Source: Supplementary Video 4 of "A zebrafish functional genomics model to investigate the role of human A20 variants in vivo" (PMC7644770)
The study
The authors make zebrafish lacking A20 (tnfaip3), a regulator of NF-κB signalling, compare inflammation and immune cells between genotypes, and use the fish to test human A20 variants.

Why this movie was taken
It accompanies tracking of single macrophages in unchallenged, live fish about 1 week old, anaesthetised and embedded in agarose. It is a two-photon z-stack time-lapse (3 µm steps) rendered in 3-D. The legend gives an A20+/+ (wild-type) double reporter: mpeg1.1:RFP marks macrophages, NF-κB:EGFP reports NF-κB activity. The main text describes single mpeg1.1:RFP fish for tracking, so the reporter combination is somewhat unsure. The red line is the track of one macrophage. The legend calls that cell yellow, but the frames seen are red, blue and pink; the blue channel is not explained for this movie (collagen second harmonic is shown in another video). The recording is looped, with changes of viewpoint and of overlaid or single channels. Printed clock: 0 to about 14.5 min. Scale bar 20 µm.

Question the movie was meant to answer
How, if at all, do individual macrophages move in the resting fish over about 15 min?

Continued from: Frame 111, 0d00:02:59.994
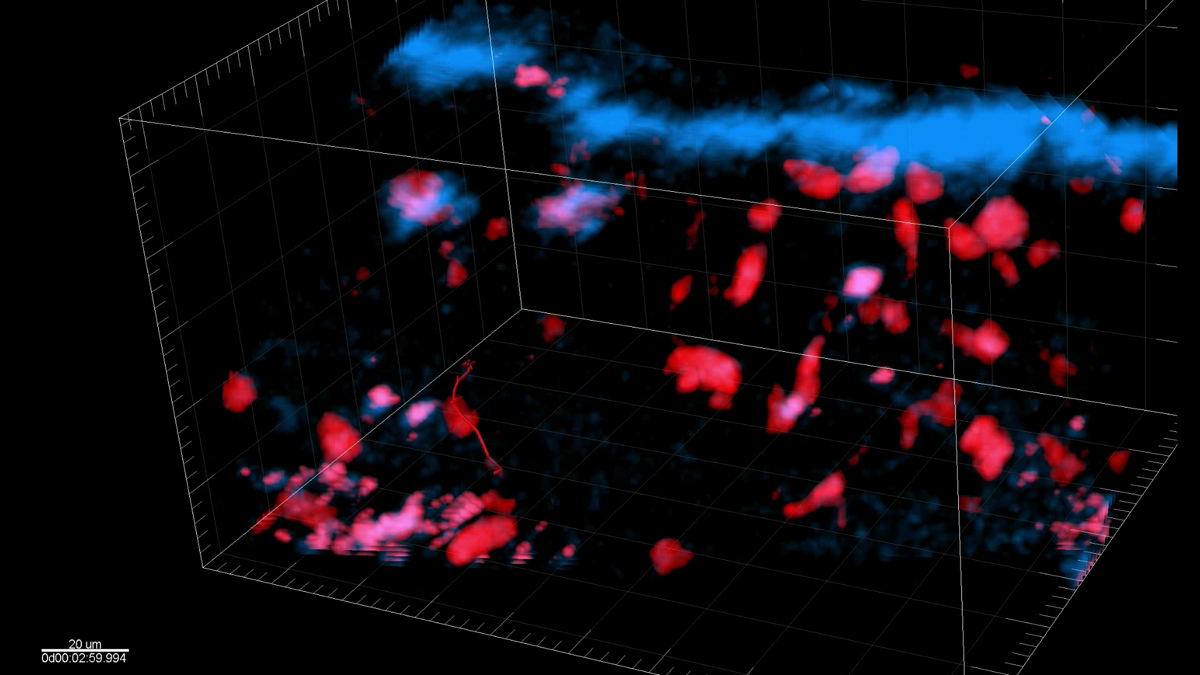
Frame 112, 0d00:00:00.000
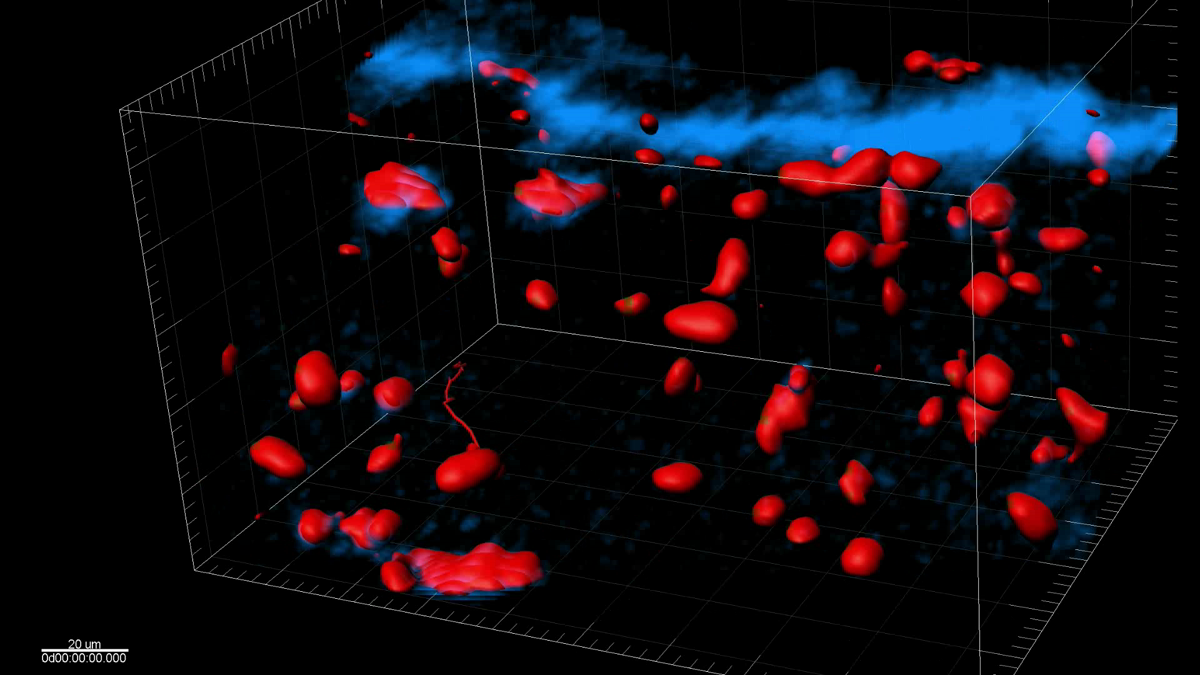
No macrophage has run backward or rounded up: the recording restarts at time zero, now with each mpeg1.1:RFP body drawn as a smooth computed surface. That rendering can erase thin protrusions and split or join touching cells, so the smooth outlines here do not show retraction.

Against 3 min, this start shows what the tracked macrophage achieved early. At zero it sits at the straight end with the whole path still ahead; by 3 min it has nearly reached the bend, roughly 12-16 µm away in projection. About half its journey therefore falls in the first three minutes, supporting an early run followed by pauses and shorter runs.

The deep macrophage is compact here but oblique and forked at 3 min, consistent with protrusion before its later transfer.

The surfaces also enclose striped double-signal bodies, some possibly autofluorescent, so not every outlined object is securely a macrophage.

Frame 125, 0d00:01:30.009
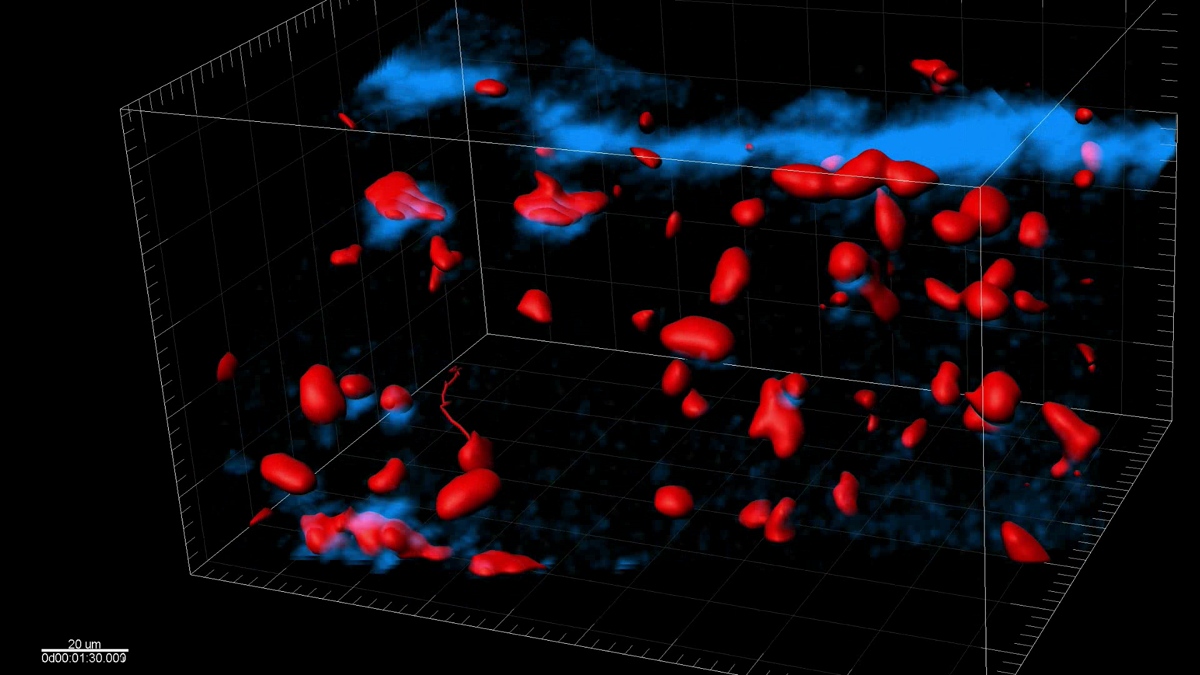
The tracked macrophage sets off against a shift of the whole field. At time zero it is only a small bump where the path meets a larger oval surface. By 1 min it rises as a cone above the oval, and by 1.5 min a separate pear-shaped body, narrowed toward the kinks, covers roughly the first 10 µm of the straight leg. The first surface probably joined two touching macrophages, although a protrusion with an unresolved neck is possible. The oval meanwhile sinks away by about 9 µm, so part of their separation is the neighbour's displacement. The pear shape fits a cell extending its front along the route.

With little view change, the shift is plain: sheet, macrophages and double-signal bodies all move the same way, more in each half-minute, reaching about 3 µm near the sheet and 5 µm deeper in. The fish is probably settling or flexing in its mount. The striped double-signal patch shrinks because it is carried out of the volume, so this is not macrophage migration.

Against that shared motion, individual reshaping still shows. Beneath the sheet, a small body beside a rounded macrophage enlarges within 30 seconds and stays large, while arm-like bodies appear around another. The deep oblique macrophage broadens, then forks, consistent with local protrusion.

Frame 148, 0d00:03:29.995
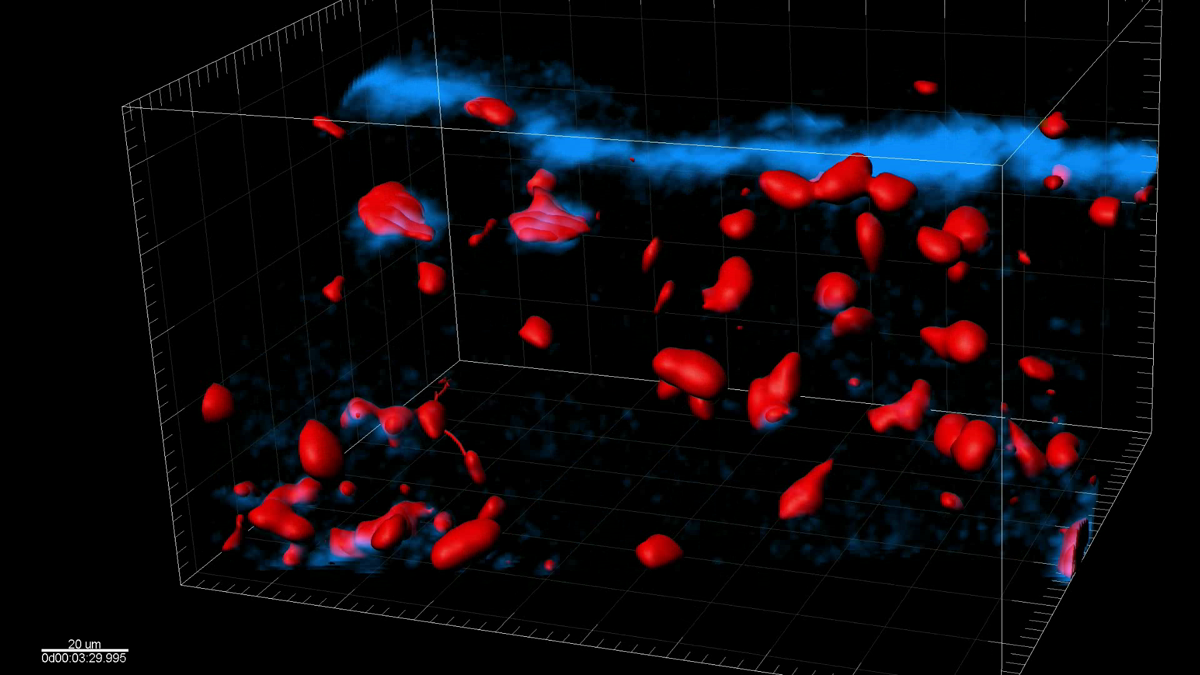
The tracked macrophage completes its early run, moving up the straight leg to the bend in about two minutes. Its pear-shaped body first lengthens along the route. By 3 min a larger body lies near the bend and a small piece trails on the straight leg, still there at 3.5 min. The front has probably advanced faster than the rear detached, leaving a tail joined by a neck too thin for the surface to include, though a separate neighbour is possible.

Elsewhere, two deep fragments become one oblique macrophage by 2 min, which forks and then draws into a tapered spindle, supporting the protrusion sequence before its later transfer. A lobed central macrophage extends a long process and then thickens again, while a compact neighbour becomes branched. Beneath the sheet, the arm-like bodies are mostly gone, fitting transient probing or separate cells shifting. A grooved round body resolves into two, probably touching macrophages rather than a division.

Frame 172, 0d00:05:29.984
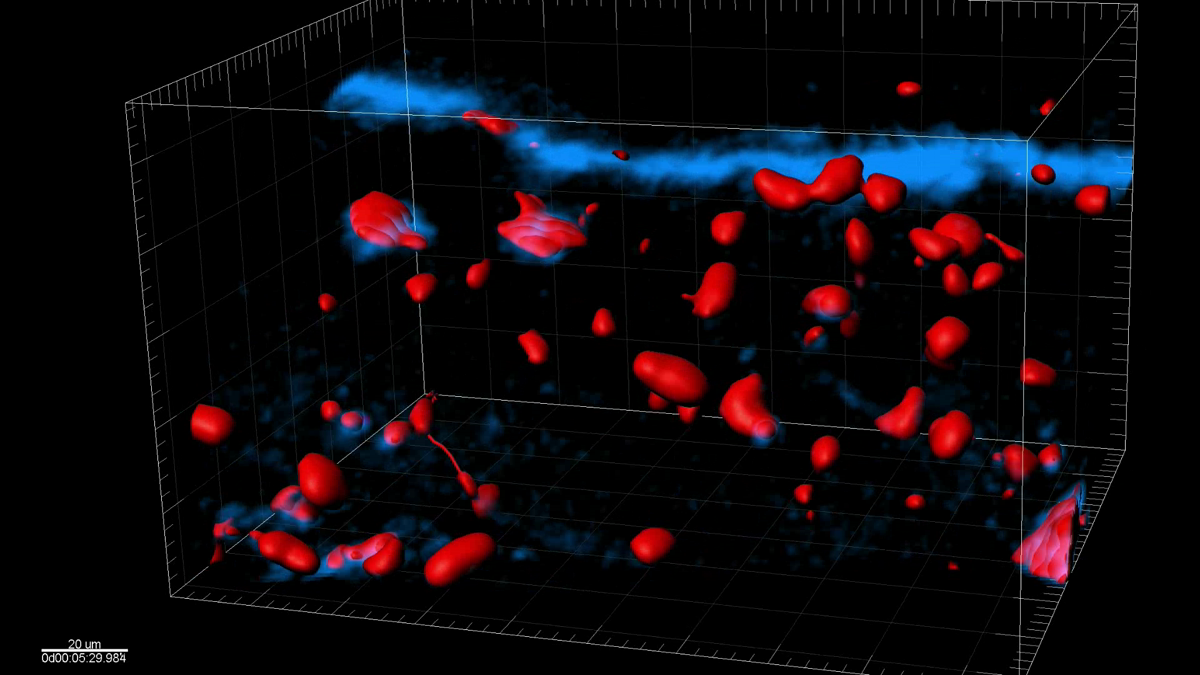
The deep spindle macrophage shows how its body transfer works: it first extends a long, thin process, then moves its bulk along it. At 4–4.5 min most of the cell sits at its old site. By 5 min it is a dumbbell with a narrow waist, and by 5.5 min a rounded body lies about 11 µm away with small remnants behind. Its contents are probably squeezed forward by rear contraction, perhaps through a tight tissue gap.

The tracked macrophage seems to edge into the kinked leg, leaving only a short stub uncovered, though the view tilts. The piece I took for its trailing tail does not follow; it elongates beside the track start at 4 min, then lies near an enlarged separate body, so it more likely belongs to the small neighbour.

A central macrophage withdraws its long process into a comma shape. Nearby, the two touching bodies again appear as one, so their separation is less secure than I suggested.

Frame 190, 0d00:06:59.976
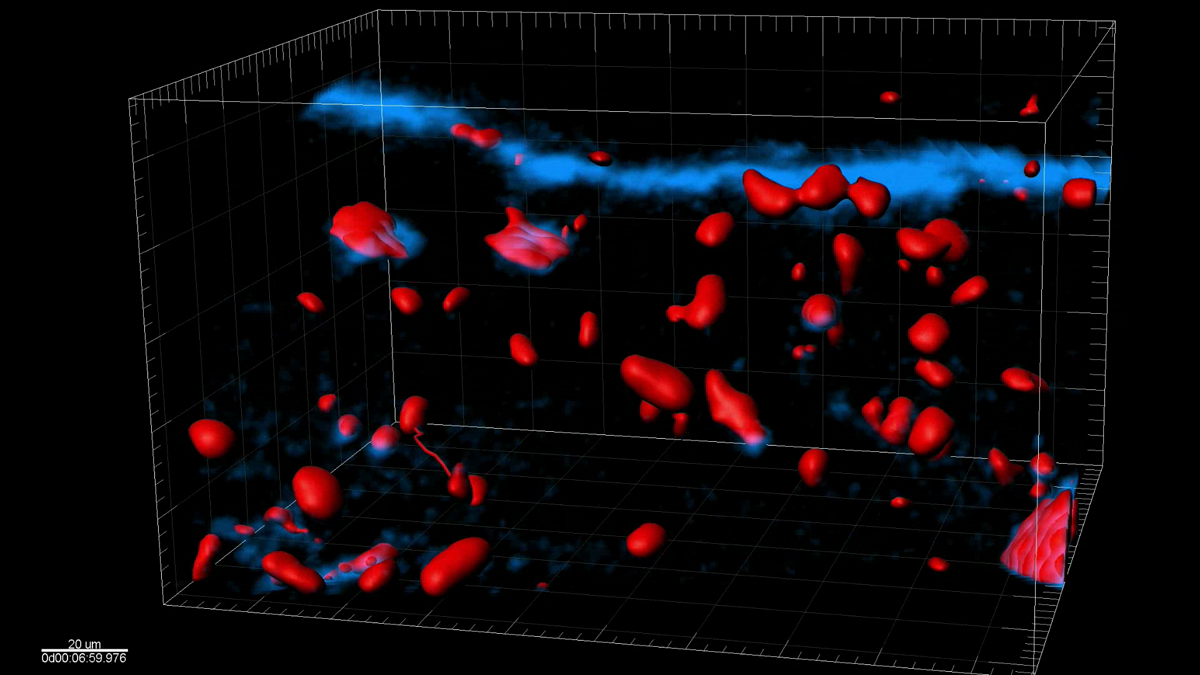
The deep migrating macrophage completes its body transfer by drawing in its rear. Its remnants at 5.5 min give way at 6 min to a teardrop with its tail pointing back toward the old site, and by 6.5 min the body is compact with the tail gone. The remnants were therefore probably parts of a tail too thin for the surface to join.

The tracked macrophage now covers the stub left open ahead of it and rounds up over the kinked leg, while the straight leg behind stays uncovered. This supports renewed travel, although tilt adds uncertainty.

Others remodel in place. The comma-shaped central macrophage becomes angular, then a tapered spindle. The tapered cell beside the stable oval one forks by 6 min and breaks into several lobes, probably branched protrusions with unresolved necks. A lobe beneath another rounded cell becomes a separate surface, which could equally be a second cell. The three-lobed group beneath the sheet barely changes.

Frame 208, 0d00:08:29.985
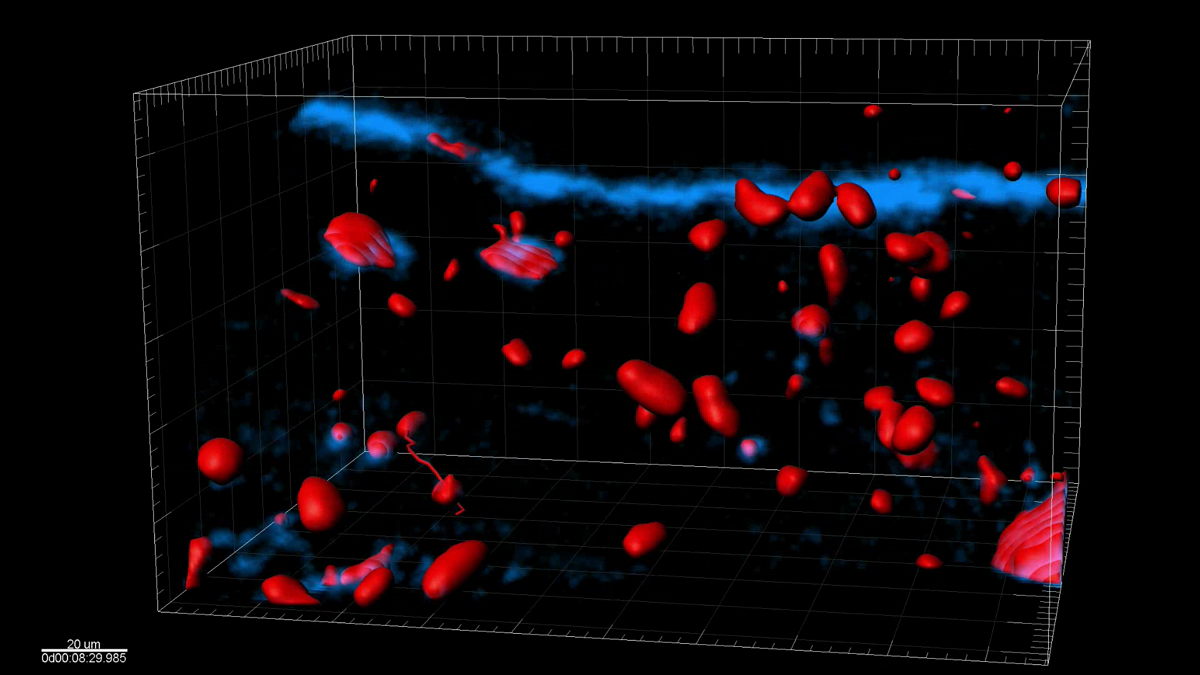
Resting macrophages mostly draw in protrusions over these 90 seconds instead of travelling. One deep in the tissue loses its side foot, which thins and fragments at 7.5 min, is only a tip by 8 min and is gone by 8.5 min, leaving a smooth oval. The tapered macrophage beside the large oval cell does the same later and faster: its process still reaches a small double-signal body at 8 min, then withdraws within 30 seconds, leaving that body in place. The body is therefore probably a separate object the cell was touching, perhaps probing, and was not engulfed.

The tracked macrophage compacts and uncovers kinked path behind it. Its centre holds still until 8 min and then shifts by only about 2 µm, so it seems to be gathering its rear as it takes a short step.

The small macrophage's two surfaces become one on the straight leg by about 8 min, exposing a short hook at the path's straight end as it leaves it.

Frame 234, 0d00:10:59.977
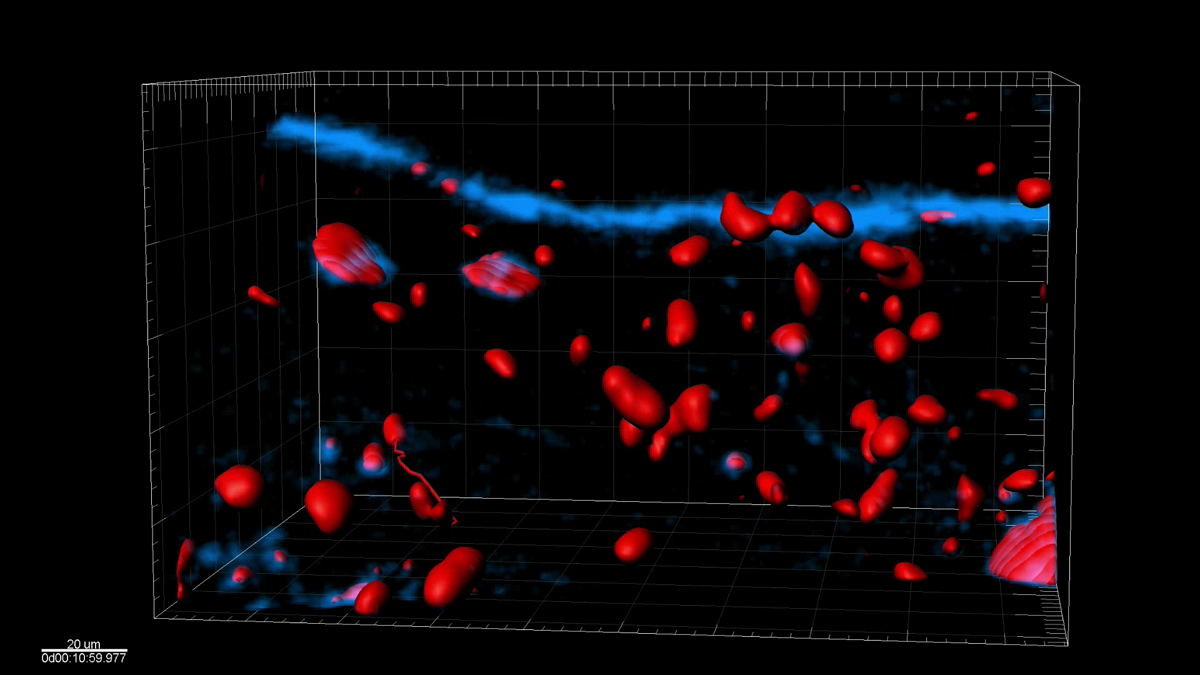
Resting macrophages probe repeatedly from fixed sites, and the deep oval cell shows it best. Having just lost its side foot, it pushes out a thin-necked, bulb-tipped one within 30 seconds, then loses it again, leaving only specks by about 10 min. Rapid actin extension followed by retraction would explain this cycle without moving the body.

The tapered macrophage beside the large oval cell first thickens, then sends a process toward the small lobes beneath that cell by 10-10.5 min and seems to meet one by 11 min, by contact or by surface drawing. The oval cell itself keeps its shape.

One macrophage in the deep cluster does travel. It lengthens from beneath its rounded neighbour and separates by about 8 µm, more than the tilt seems to explain.

The tracked macrophage finishes its short step by about 9.5-10 min, gaining some 2 µm, and then sits near its path's end, while the small one stays on the straight leg and becomes lobed.

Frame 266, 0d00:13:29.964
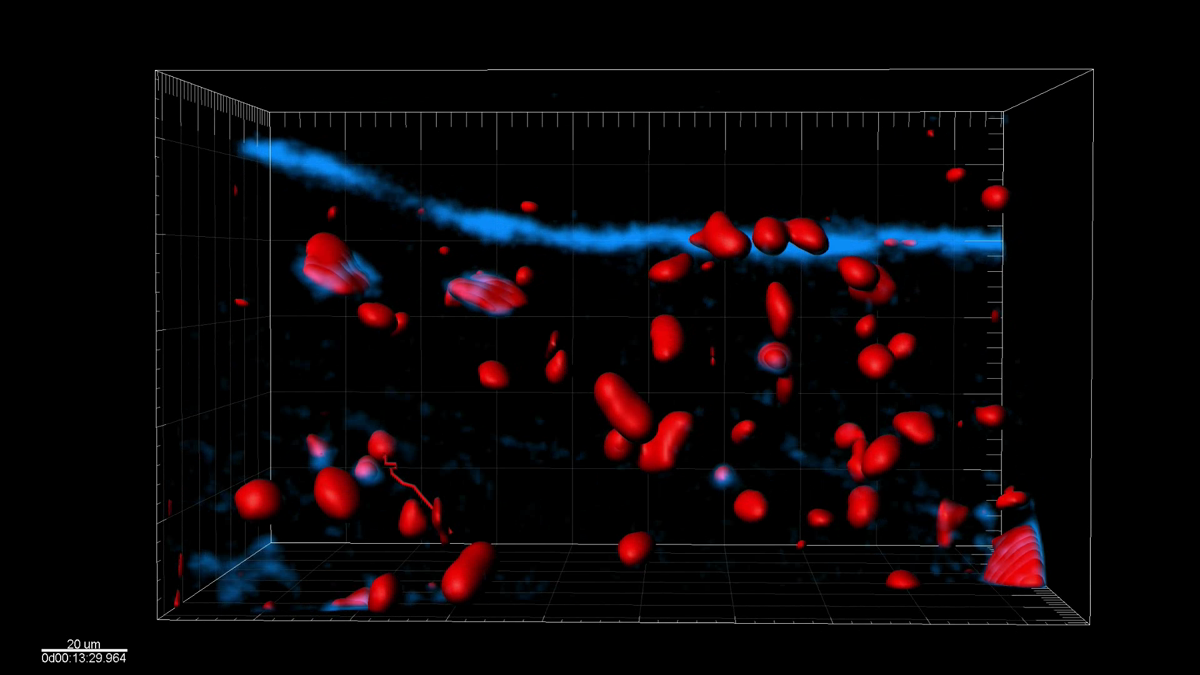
Macrophage travel has largely given way to probing and rounding up. The tracked macrophage stays at the end of its path throughout, keeping almost the same spacing from the double-signal pair. One small mid-depth cell shows the probing cycle clearly: a thin upward process is present at 12 min, gone by 12.5 min and back, partly detached in the rendering, by 13.5 min. That timing fits repeated actin extension and retraction, with the body in place.

Elsewhere cells gather themselves in. A lobed deep macrophage becomes a smooth ball by 13 min, and the long oblique one beside it shortens only in the last 30 seconds, probably by cortical contraction. Near the track start, the small cell's lobed surface parts into a compact body and a sliver, perhaps a thin-necked protrusion.

The large oval cell's neighbour contracts into a smooth, curved body and leaves the round lobe beneath the oval separate. This supports the arch having been several touching cells. The group at the sheet also repeatedly joins and parts without moving, so it is probably three neighbouring macrophages.

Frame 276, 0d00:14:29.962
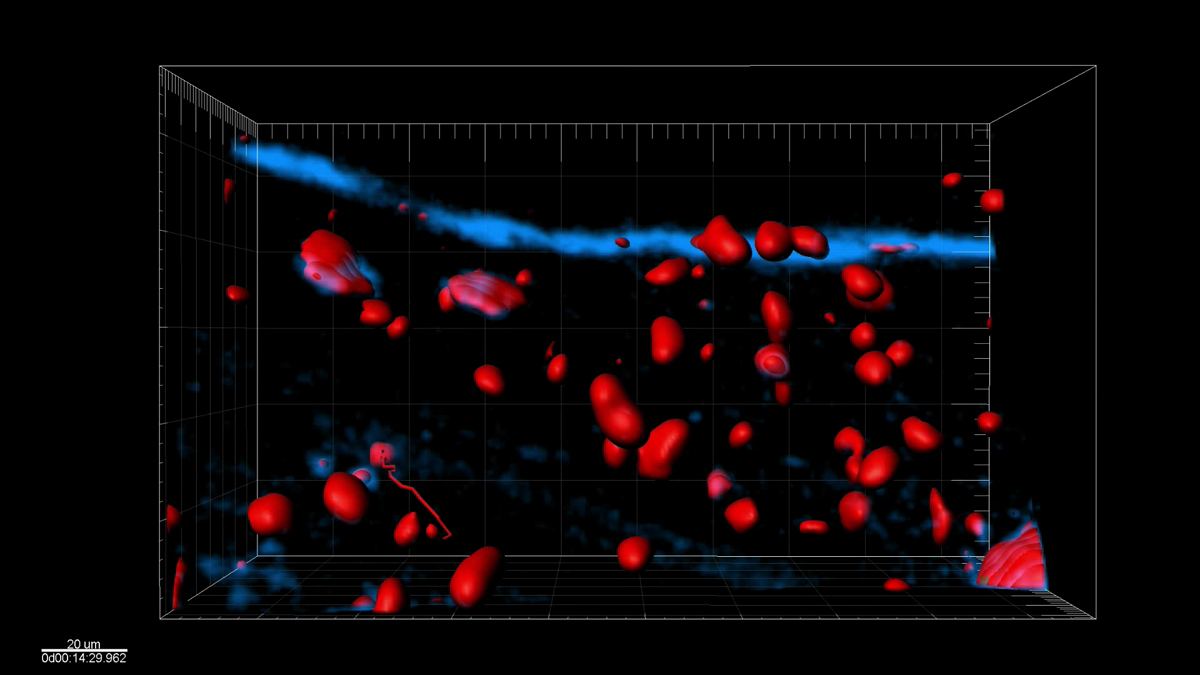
The tracked macrophage ends the recording parked at the tip of its path, beside the same double-signal pair. A resting wild-type macrophage can therefore crawl roughly 25 µm in under 15 minutes, mostly in an early run, and then stop.

Probing continues around it. Near the track start, the small macrophage's compact body and sliver become one branched, star-like cell by 14 min, then draw in within 30 seconds to a compact body with a tiny bead beside it. This supports the sliver having been a thin-necked protrusion of that cell, and such speed fits actin-driven arms being withdrawn by cortical contraction. Its withdrawal leaves the vacated straight leg bare again.

Near the volume's far edge, a blocky macrophage sends out a tapered process by 14 min, then narrows to a spindle as its side lobe disappears, perhaps retracted or separated from a touching neighbour. Most others hold their sites, including the group at the sheet.

